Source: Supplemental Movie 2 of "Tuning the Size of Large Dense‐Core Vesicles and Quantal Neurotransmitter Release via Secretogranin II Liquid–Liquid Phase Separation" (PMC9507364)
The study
The authors use cultured adrenal chromaffin cells from adult mice to ask whether secretogranin II (SgII), a protein inside large dense-core vesicles, affects these vesicles and what they release.

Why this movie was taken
It is the knockdown half of a pair; Movie 1 shows a control cell with scrambled shRNA. Here the cell was co-transfected with an shRNA plasmid against SgII and with NPY-pHluorin, then cultured for 4 days. NPY-pHluorin is a vesicle cargo carrying a pH-sensitive tag: dark at the acidic pH inside vesicles (about 5.5), fluorescent at the outside pH (7.4). Single greyscale panel, live TIRF microscopy, which images only the thin layer near the coverslip. Exposure 53 ms per frame; no clock is printed, and many frames in the file are repeats. The label '2Ca SE' in the first and last frames probably means standard external solution with 2 mM calcium; the stimulus in these experiments was 70 mM KCl. Scale bar 5 µm. Identified from the file caption; the frames do not state the genotype.

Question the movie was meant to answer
How does the NPY-pHluorin signal behave over time, and with changes of solution, in an SgII-knockdown cell?

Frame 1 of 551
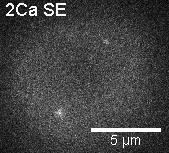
The chromaffin cell is at rest, with nearly all of its NPY-pHluorin silent. This neuroendocrine cell packs catecholamines, neuropeptides such as NPY, and granins including SgII into large dense-core vesicles, which a proton pump keeps acidic. When the membrane is depolarised, for example by high KCl, voltage-gated calcium channels open and calcium drives SNARE-mediated fusion of docked vesicles. The opening fusion pore lets protons out, so the tagged NPY lights up within milliseconds; the signal then fades as peptide disperses or, if the pore recloses, as the vesicle reacidifies. Granins help condense cargo in the vesicle core, so losing SgII could alter vesicle number, size or acidity, or how fast cargo leaves.

Here, probably in 2 mM calcium without stimulation, the cell's footprint on the coverslip, roughly 10 µm across, gives only a faint haze, perhaps from cell autofluorescence or residual tag fluorescence. That fits quenched cargo, though a dark vesicle cannot be told from an absent one. Two small spots stand out, the brighter near one margin and a weaker one on the opposite side. They may be vesicles with a less acidic lumen, spontaneous fusions, or NPY retained at the surface after release; a single frame cannot separate these.

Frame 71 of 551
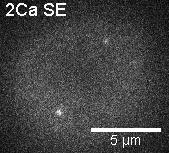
The unstimulated cell stays quiet: no new NPY-pHluorin spot appears above the noise in any frame up to here, so no vesicle can be seen opening to the outside. With the calcium channels of a resting cell mostly closed, docked vesicles would rarely fuse even with 2 mM calcium outside, though very weak fusions or ones away from the coverslip could be missed.

The same two spots persist in place, flickering little more than the noise, and a third, much fainter one becomes evident near the margin about 2.6 µm from the weaker of them. Their persistence weakens the idea that they are fresh spontaneous fusions releasing freely diffusing NPY, which would spread and fade. Vesicles with a poorly acidified lumen held near the membrane, or NPY cargo stuck at a release site, fit better. At 53 ms per frame, with no gaps, this stretch lasts about 3.7 s, so slower cargo loss is not excluded. Whether SgII loss contributes to these spots cannot be judged from this cell alone. The steady signal gives a baseline for any later change of solution.

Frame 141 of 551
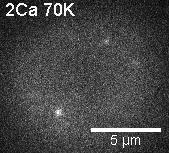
The cell has been switched to 70 mM potassium and begins to release at once: about six vesicles probably fuse with the membrane facing the coverslip in roughly 2 s. High potassium outside collapses the potassium gradient, depolarising the cell and opening its calcium channels. The first NPY-pHluorin flash, 2.4 µm from the weaker persistent spot, comes as the label changes and is over in about 0.1 s. Others follow one after the other at separate sites, so vesicles fuse individually rather than in one synchronous burst.

Their fates already differ. One 2.9 µm from the bright persistent spot lasts about 0.2 s, and two more flash for a single frame. The strongest, 2.6 µm from that spot, lights fully within one frame, holds for about 0.25 s, then drops to a dim signal that fades over roughly 0.6 s, as if some NPY leaves late. Such signals fit a pore opening, lumen neutralisation, then NPY escaping; resealing with reacidification would also darken a spot, and no spreading cloud is caught to decide.

The bright persistent spot also flares and widens for about 0.1 s, then returns to its former level. A vesicle fusing beside or on top of it is likely, though a brief change in that vesicle itself is possible. The weaker one does not respond. These events alone cannot show whether SgII loss alters release.

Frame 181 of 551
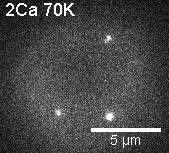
Under sustained high potassium, the chromaffin cell keeps releasing vesicles one at a time. In a mostly quiet stretch only two weak signals flash for about a frame each. Then one NPY-pHluorin spot lights up 3.7 µm from the bright persistent spot and is gone after about 0.2 s, and a weak one follows nearer the opposite margin for about as long. Two more signals then appear in the same frame: a strong one at a different site, also 3.7 µm from that spot, and one at the weaker persistent spot. Lasting depolarisation probably keeps calcium elevated, so each docked vesicle fuses at its own random moment. The strongest signal could mean more NPY cargo or a fusion caught soon after its pore opened.

The brightening at the weaker persistent spot is centred roughly 0.25 µm from where that spot had stayed. A neighbouring vesicle fusing there is likely, though the original vesicle moving and opening is possible. The bright persistent spot stays put without flaring, which still fits trapped NPY or a poorly acidified vesicle. The fate of the two newest signals is not yet visible.

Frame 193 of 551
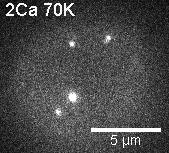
The depolarised cell keeps fusing vesicles, and one release can now be followed to its end. The strong NPY-pHluorin signal holds its brightness for about 0.25 s, then falls to nothing at the same place within about 0.15 s, as if the lumen stayed neutral until the peptide left. The persistent spots outlast it, so photobleaching is a poor explanation. Resealing with reacidification remains possible but would have to be very fast. No spreading cloud is caught, as expected if freed NPY diffuses away between frames.

The signal beside the weaker persistent spot remains and looks elongated, which favours a second vesicle next to the original. Its NPY evidently leaves more slowly, perhaps through a narrow pore or from a slowly dissolving core.

After a faint glow near the cell's middle lasting about 0.25 s, two new vesicles light up: one 2.4 µm from the weaker persistent spot, where the first flash of the response occurred, and a much brighter one 1.5 µm from the brighter persistent spot. The latter is half bright for one frame and then full, so its pore may simply have opened partway through that exposure.

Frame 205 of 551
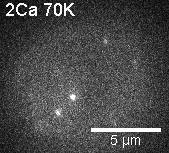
The depolarised cell's open vesicles now empty at clearly different speeds. The vesicle 2.4 µm from the weaker persistent spot loses its NPY-pHluorin signal about 0.15 s after lighting up. The elongated signal at that persistent spot, lit for about 0.8 s, then fades within roughly 0.2 s and leaves only the faint original in its old place, supporting a neighbouring vesicle having fused there while the original stayed put.

The brightest vesicle behaves differently: it holds its signal for about 0.6 s, starts to shrink two frames ago and dims in the current frame, with some NPY still inside. Its centre is display-saturated, but its unsaturated rim also stays nearly level until the drop, so the plateau is real. Probably its lumen neutralised while a narrow pore or slowly dissolving core retained peptide, until the pore widened or the core loosened. Partial resealing with reacidification is not excluded.

Because these vesicles share one cell and one stimulus, their differences probably lie in individual pores, cores or cargo loads; whether SgII loss shifts that balance needs the control. No new fusion stands out clearly from the noise.

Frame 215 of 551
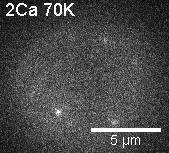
The brightest vesicle finishes emptying, while another slowly becomes visible near the cell's edge. After its long plateau and partial dimming, the first loses all detectable NPY-pHluorin within about 0.15 s more, while the bright persistent spot nearby stays lit. That abrupt end suits a widening pore or loosening core letting the last NPY escape better than gradual reacidification, though no spreading cloud is clear.

The new signal, about 4 µm from the bright persistent spot, is barely above noise at first, strengthens over about 0.2 s, then wavers in place for about 0.3 s and is now weaker. A vesicle with little NPY, or one leaking through a narrow pore, could do this. So could an already neutral vesicle moving closer to the coverslip, so fusion is probable rather than certain.

The vesicle that opened 2.4 µm from the weaker persistent spot leaves no detectable residue, so its NPY seems to have cleared or been quenched completely. The faint glow visible 2.6 µm from that spot lies at a different place, where it has been since rest, and is a third standing spot.

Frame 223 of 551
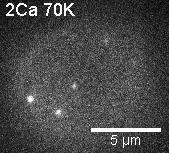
Under sustained potassium, the chromaffin cell opens another vesicle, and this one reaches full brightness gradually. About 2.2 µm from the bright persistent spot, NPY-pHluorin climbs from a barely detectable glimmer to a bright spot over about 0.3 s, then holds without spreading. Several vesicles earlier in this cell reached full brightness within a frame or two, so this slower climb is a property of this vesicle. A narrow or flickering pore could slow lumen neutralisation while retaining peptide, although a vesicle being drawn closer to the coverslip could also produce it. The plateau shows that NPY has not yet left in bulk; whether it will escape abruptly, like that of the earlier bright vesicle, is still open.

A second vesicle has just lit up more weakly toward the cell's interior, also about 2.2 µm from that persistent spot, probably a new fusion. Meanwhile the faint edge signal disappears soon after the interval starts, consistent with a small cargo load leaving, though resealing or movement away from the membrane remains possible. Both persistent spots remain, so the changes are local to individual vesicles.

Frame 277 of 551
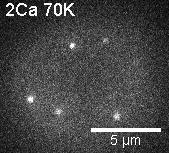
The depolarised cell pauses and then fuses two more vesicles, while two already open ones behave in opposite ways. The interior vesicle brightens further, holds for about 0.3 s, then dims over about 0.2 s. As it dims the signal stretches, and a compact remnant about 0.25 µm to one side lasts a few frames more. That suits the vesicle shifting or a neighbour lying beside it better than NPY spreading as a cloud. The vesicle 2.2 µm from the bright persistent spot instead stays bright throughout, now for nearly 3 s, and neither it nor its unsaturated rim fades. A narrow pore or slowly dissolving core probably retains its NPY; a pore that has closed without the lumen reacidifying would look the same.

After about 1.5 s without a clear new fusion, a broad bright NPY-pHluorin spot grows from a faint glow far from both persistent spots, over about 0.4 s. Shortly afterwards a compact one climbs to full brightness in about 0.2 s, 2.4 µm from the weaker persistent spot, at the place where two earlier flashes occurred. The slow climbs suggest early narrow pores, or vesicles approaching the coverslip. Release therefore continues under high potassium, still vesicle by vesicle.

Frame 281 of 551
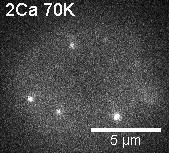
The two newest vesicles diverge: one begins to lose its NPY abruptly while the other continues to brighten. The compact vesicle 2.4 µm from the weaker persistent spot holds its NPY-pHluorin signal for about 0.2 s after its climb, then drops sharply in the current frame, keeping somewhat over half of its peak. It stays compact as it dims, with no halo to show NPY spreading beside it. This repeats the plateau-then-drop of the earlier brightest vesicle, so sudden pore widening or core loosening probably ends a brief period of retention here too, though fast reacidification is not excluded.

The vesicle far from both persistent spots instead grows steadily brighter and better defined in place. Its lumen is probably still neutralising through a narrow pore, although movement toward the coverslip could contribute.

Near the cell margin, about 2.6 µm from that vesicle, a diffuse patch appears without a preceding compact spot. It may be NPY from a vesicle that emptied too quickly to be caught intact, or one that fused outside the thin imaged layer; one frame cannot confirm it.

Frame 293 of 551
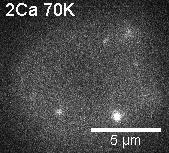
The cell continues asynchronous release under high potassium, with one vesicle at last losing its NPY while the brightest one still gains signal. Of the two spots 2.2 µm apart, the one farther from the brightest vesicle is the long-retaining vesicle. After holding its NPY-pHluorin signal for more than 3 s, it dims in place over about 0.5 s, leaving at most a faint haze. That decline is slower than the drops of several other vesicles and suits leakage through a narrow pore or core dissolution once begun, though reacidification after resealing remains possible. Its neighbour, the bright persistent spot, stays lit.

The compact vesicle's remaining signal vanishes in the next frame, completing its loss within about 0.1 s. The brightest vesicle keeps growing: its centre is display-saturated, but its unsaturated rim nearly doubles while its position stays fixed. More tag is probably becoming neutral, or the vesicle is coming closer to the coverslip, rather than NPY spreading away.

About 1.7 µm from the weaker persistent spot, a diffuse signal has just appeared, probably a new fusion whose NPY is already dispersing or one above the imaged layer.

Faint haze lingers at the margin patch noted earlier, so rapidly escaping NPY now seems a less convincing explanation there.

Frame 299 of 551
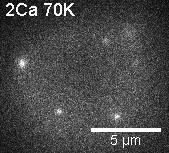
The depolarised cell's brightest vesicle abruptly loses most of its NPY while another vesicle opens across the cell. The first keeps brightening for well over a second, as its unsaturated rim shows, then shrinks within about 0.1 s to a compact remnant in the same place. This climb followed by a sudden drop suits a pore that widens, or a core that loosens, after a period of retention. Its rim falls together with its centre, so its earlier broadening was further brightening, not escaping NPY.

About 4.3 µm from the bright persistent spot, near the margin, a vesicle lights up and strengthens over the last three frames. Its lumen is probably neutralising through a narrow pore, though it could also be moving closer to the coverslip.

The diffuse signal near the weaker persistent spot dims in place, about twice as broad as a compact vesicle from its first frame and not widening further. Its NPY may have dispersed before it was caught and now linger between membrane and glass, or the vesicle may have fused above the thin imaged layer. The haze at the margin patch also fades into background, so slowly clearing NPY remains possible there.

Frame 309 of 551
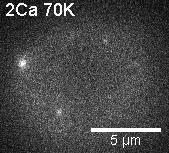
The depolarised cell enters a quiet stretch, with no new fusion clear of the noise, while the vesicle that recently lit up at its margin keeps its NPY. That vesicle's NPY-pHluorin stays bright and in place throughout, so its climb has become a plateau of about half a second. Its lumen has probably neutralised, with a narrow pore or slowly dissolving core retaining the peptide. A pore that closed before the lumen reacidified would look the same for a time. The surrounding halo neither spreads outward nor moves away, so it gives little evidence of escaping NPY.

The earlier brightest vesicle's remnant vanishes within about 0.1 s, completing its abrupt loss, while the bright persistent spot about 4 µm away stays lit. The diffuse signal 1.7 µm from the weaker persistent spot instead clears over roughly 0.2 s, so it outlasts the sharp drop but does not linger. Both persistent spots remain.

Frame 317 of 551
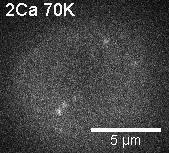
The margin vesicle ends its retention and loses its NPY-pHluorin, while a weak new signal develops beside the bright persistent spot. The vesicle holds its plateau for about 0.7 s in all, then dims in place and vanishes within about 0.15 s. This clear plateau-then-drop again suits a narrow pore that widens, or a core that suddenly loosens. It does not broaden as it dims. Without a visible spreading cloud, resealing and reacidification remain possible, though slower loss would then be expected.

About 0.7 µm from the bright persistent spot, toward the cell's interior, a faint glow sharpens into a separate spot over the last few frames. The original stays put, so this is probably a second vesicle fusing with little NPY or through a narrow pore; an already neutral vesicle approaching the coverslip could look similar.

The faint standing spot 2.6 µm from the weaker persistent spot is still detectable, as it has been since rest, so it reports no retention from the releases seen here.

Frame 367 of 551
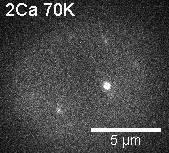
The depolarised chromaffin cell resumes brisk release, fusing several well-loaded vesicles at separate sites. The weak vesicle 0.7 µm from the bright persistent spot becomes intensely bright within the next 0.3 s, so little NPY no longer explains its dim start. Its lumen was probably still neutralising through a narrow pore, although approach to the coverslip could contribute. It then holds its NPY-pHluorin signal for about a second without spreading, consistent with retained peptide, and loses it within about 0.2 s. Early in this stretch a diffuse glow near the margin, 4.6 µm from that persistent spot, comes and goes in about 0.5 s.

During that plateau, another vesicle lights up 3.2 µm from the weaker persistent spot and stays bright for about 0.7 s; the two losses come separately, the newer vesicle following the first by about 0.15 s. A third opens 2.4 µm from the bright persistent spot and is gone after only about 0.3 s. NPY escape is likely, but resealing and reacidification remain possible.

After a quiet half second, a very bright vesicle opens nearly 4 µm from the bright persistent spot, about 0.3 µm from a site that flashed early in the stimulus, so the cell still has releasable vesicles. Both persistent spots remain.

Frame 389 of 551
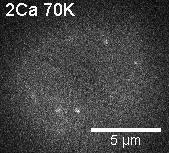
The depolarised cell's brightest vesicle now loses its signal progressively rather than in one abrupt drop, while two neighbouring vesicles light up near the bright persistent spot. The brightest vesicle first gains a little more NPY-pHluorin signal. Its unsaturated rim then shrinks in place over about 0.5 s while its saturated centre still looks full, and the last of the signal goes in about 0.2 s. Its NPY probably leaks through a narrow pore or from a slowly dissolving core. Resealing with gradual reacidification fits this decline better than it fitted the abrupt losses, and no clear spreading cloud is caught to exclude it.

About 0.6 µm from the bright persistent spot, on the side away from that vesicle, a compact signal appears within one frame and fades over about 0.4 s, as in a small, quick release. Another, 1.4 µm from the persistent spot on the opposite side, emerges later and has climbed steadily for about half a second, far more slowly than most, probably as its lumen neutralises through a narrow pore, though approach to the coverslip is possible. Both persistent spots remain, as does the faint standing spot 2.6 µm from the weaker one.

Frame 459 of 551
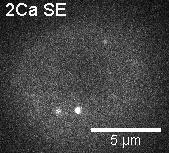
The chromaffin cell is returned to standard solution and stops visibly opening vesicles: after the label changes, no new NPY-pHluorin spot rises clearly above the noise for about 3.6 s. Repolarisation should close the calcium channels and let calcium fall, so fusion would become rare again. This fits depolarisation having driven the earlier releases.

One vesicle outlasts the stimulus. The last newcomer, the brighter of the pair 1.4 µm apart, keeps climbing across the switch for roughly 0.6 s more, then stays bright and in place until now, while its neighbour, the original persistent spot, only flickers. Its whole rise takes more than a second. Its lumen has probably neutralised through a narrow pore, while that pore or an undissolved core retains NPY. A resealed vesicle that fails to reacidify, or one pressed closer to the coverslip, remains possible. Removing the stimulus therefore neither quenches this vesicle nor makes it empty over these frames.

The weaker persistent spot remains, and so does the faint standing spot 2.6 µm from it, with no consistent loss.

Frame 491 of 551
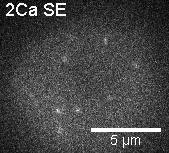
The chromaffin cell opens vesicles again in standard solution after the quiet stretch: three signals appear within about 0.2 s of one another, perhaps driven by residual calcium or incompletely washed-out potassium. A compact NPY-pHluorin spot lights up 2.3 µm from the weaker persistent spot, within about 0.2 µm of a place that flashed three times under potassium, then dims steadily over about 0.5 s. That could be a favoured release site or one vesicle reopening. A fainter one 1.1 µm away lasts about 0.4 s; a weak signal then returns within about 0.2 µm and slowly strengthens. That could be a flickering pore, a vesicle moving near the membrane, or a neighbour. A third weak signal comes and goes toward the interior.

The vesicle that outlasted the stimulus holds its plateau for over 4 s, then falls within about 0.3 s to a small remnant while its persistent neighbour stays lit. Retained NPY probably escapes as the pore widens or core loosens, without renewed depolarisation. Rapid reacidification or retreat from the coverslip remains possible.

The faint standing spot 2.6 µm from the weaker persistent spot is unchanged.

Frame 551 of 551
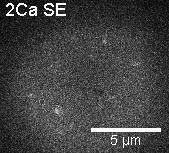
After return to standard solution, the chromaffin cell still releases three more well-loaded vesicles before quieting again. The weak site that had flickered and slowly strengthened flares for about 0.4 s and goes dark. At almost the same time a site 1.3 µm from the bright persistent spot, where a faint glow came first, climbs over about 0.3 s, holds its NPY-pHluorin for about 0.4 s and loses it within 0.2 s, leaving a weak spot about 0.2 µm away. After both have gone, a very bright vesicle opens 3.3 µm from that persistent spot and under half a micrometre from the flickering site, and fades within about 0.4 s. NPY probably leaves all three, though resealing with reacidification could fit. Since no new fusion was seen before stimulation, lingering calcium or potassium remains a likely driver; rare spontaneous fusion is possible.

The long-retaining vesicle's remnant fades away over about 0.5 s, completing its loss with a slow tail. No further clear fusion occurs in the last 1.6 s or so. Both persistent spots and the fainter standing one last to the end, so they look like stable stores of unquenched NPY. A faint margin signal stays too close to noise to call a fusion. Whether SgII loss shapes this mix of quick and delayed NPY loss needs comparison with control cells.

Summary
The chromaffin cell stores NPY-pHluorin in acidic dense-core vesicles, where the tag is dark. Depolarisation should open calcium channels and drive fusion; an opening pore then neutralises the lumen, and the vesicle lights up until NPY leaves or the vesicle reacidifies. At rest (frames 1–101) the cell shows two persistent spots, a fainter third one, and no visible fusion. At the switch to 70 mM potassium (102) vesicles start lighting up at scattered sites, nearly all one at a time, with quiet stretches and release continuing until the stimulus ends (390). Some flash for 0.05–0.25 s. Others hold a plateau, or even keep brightening, and then lose their signal within about 0.1–0.2 s (205–207, 281–282, 298–300, 314–316, 343–346). A few lose it more slowly, over about half a second (117–134, 284–294, 377–388). Back in standard solution (391), the cell opens no vesicle for about 3.7 s, though one stays bright before dropping near 488–491. Several more light up between 461 and 518 before the cell quiets again. No frames repeat; times assume 53 ms per frame without gaps.

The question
The movie answers it well for this cell. NPY-pHluorin is low and steady at rest (1–101), becomes a series of local, asynchronous flashes under high potassium (102–390), and returns to near baseline afterwards (551). The return is not immediate: one vesicle stays bright across the switch until 488–491, and new ones open later (461–518). Individual signals last from one frame to several seconds. The match with the solution changes supports depolarisation-driven fusion. The control cell of Movie 1 behaves similarly: strong flashes occur at about the same rate under potassium (about 6.4 per 100 frames, against 6.9 here), with several signals outlasting their neighbours for many seconds. The median strong flash is shorter here (about 16 frames, against 29), but the spread is so wide that these two cells do not show a difference (p about 0.2). An effect of SgII loss on fusion number, cargo load or release speed needs many cells. Signal loss through release or reacidification is also unresolved.

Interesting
1. Several vesicles retain their signal and then lose it abruptly (205–207, 281–282, 298–300, 314–316). Although their centres are display-saturated, their unsaturated rims also hold or grow until the drop, so the delay is real. A narrow pore may widen, or a core loosen; the pattern is fairly certain, the mechanism not. Brief acidic pulses during the plateau would quench open vesicles but not sealed ones; unsaturated imaging with a pH-insensitive cargo tag would separate release from reacidification.

2. A vesicle brightens over more than a second, keeps its NPY past the end of stimulation and then loses it (378–491), and other vesicles open late (461–518). Cargo loss may not need continued depolarisation, and residual calcium may drive late fusion. Confidence is moderate for the first, low for the second. Simultaneous calcium imaging and timed washout would test both.

3. One place flashes four times, always within about 0.2 µm (102, 193–195, 274–281, 461–472). It may be a favoured release site or one vesicle reopening. The repetition is clear, the cause unknown; a second, pH-insensitive vesicle label would show whether a vesicle stays there between flashes.

4. Two spots, and a fainter third, stay lit throughout (1–551), perhaps poorly acidified vesicles or NPY stuck at the surface. Their persistence is clear, their identity unknown. Acidic pulses should quench only surface-connected NPY. The control cell also has standing spots at rest, so they need not reflect SgII loss.

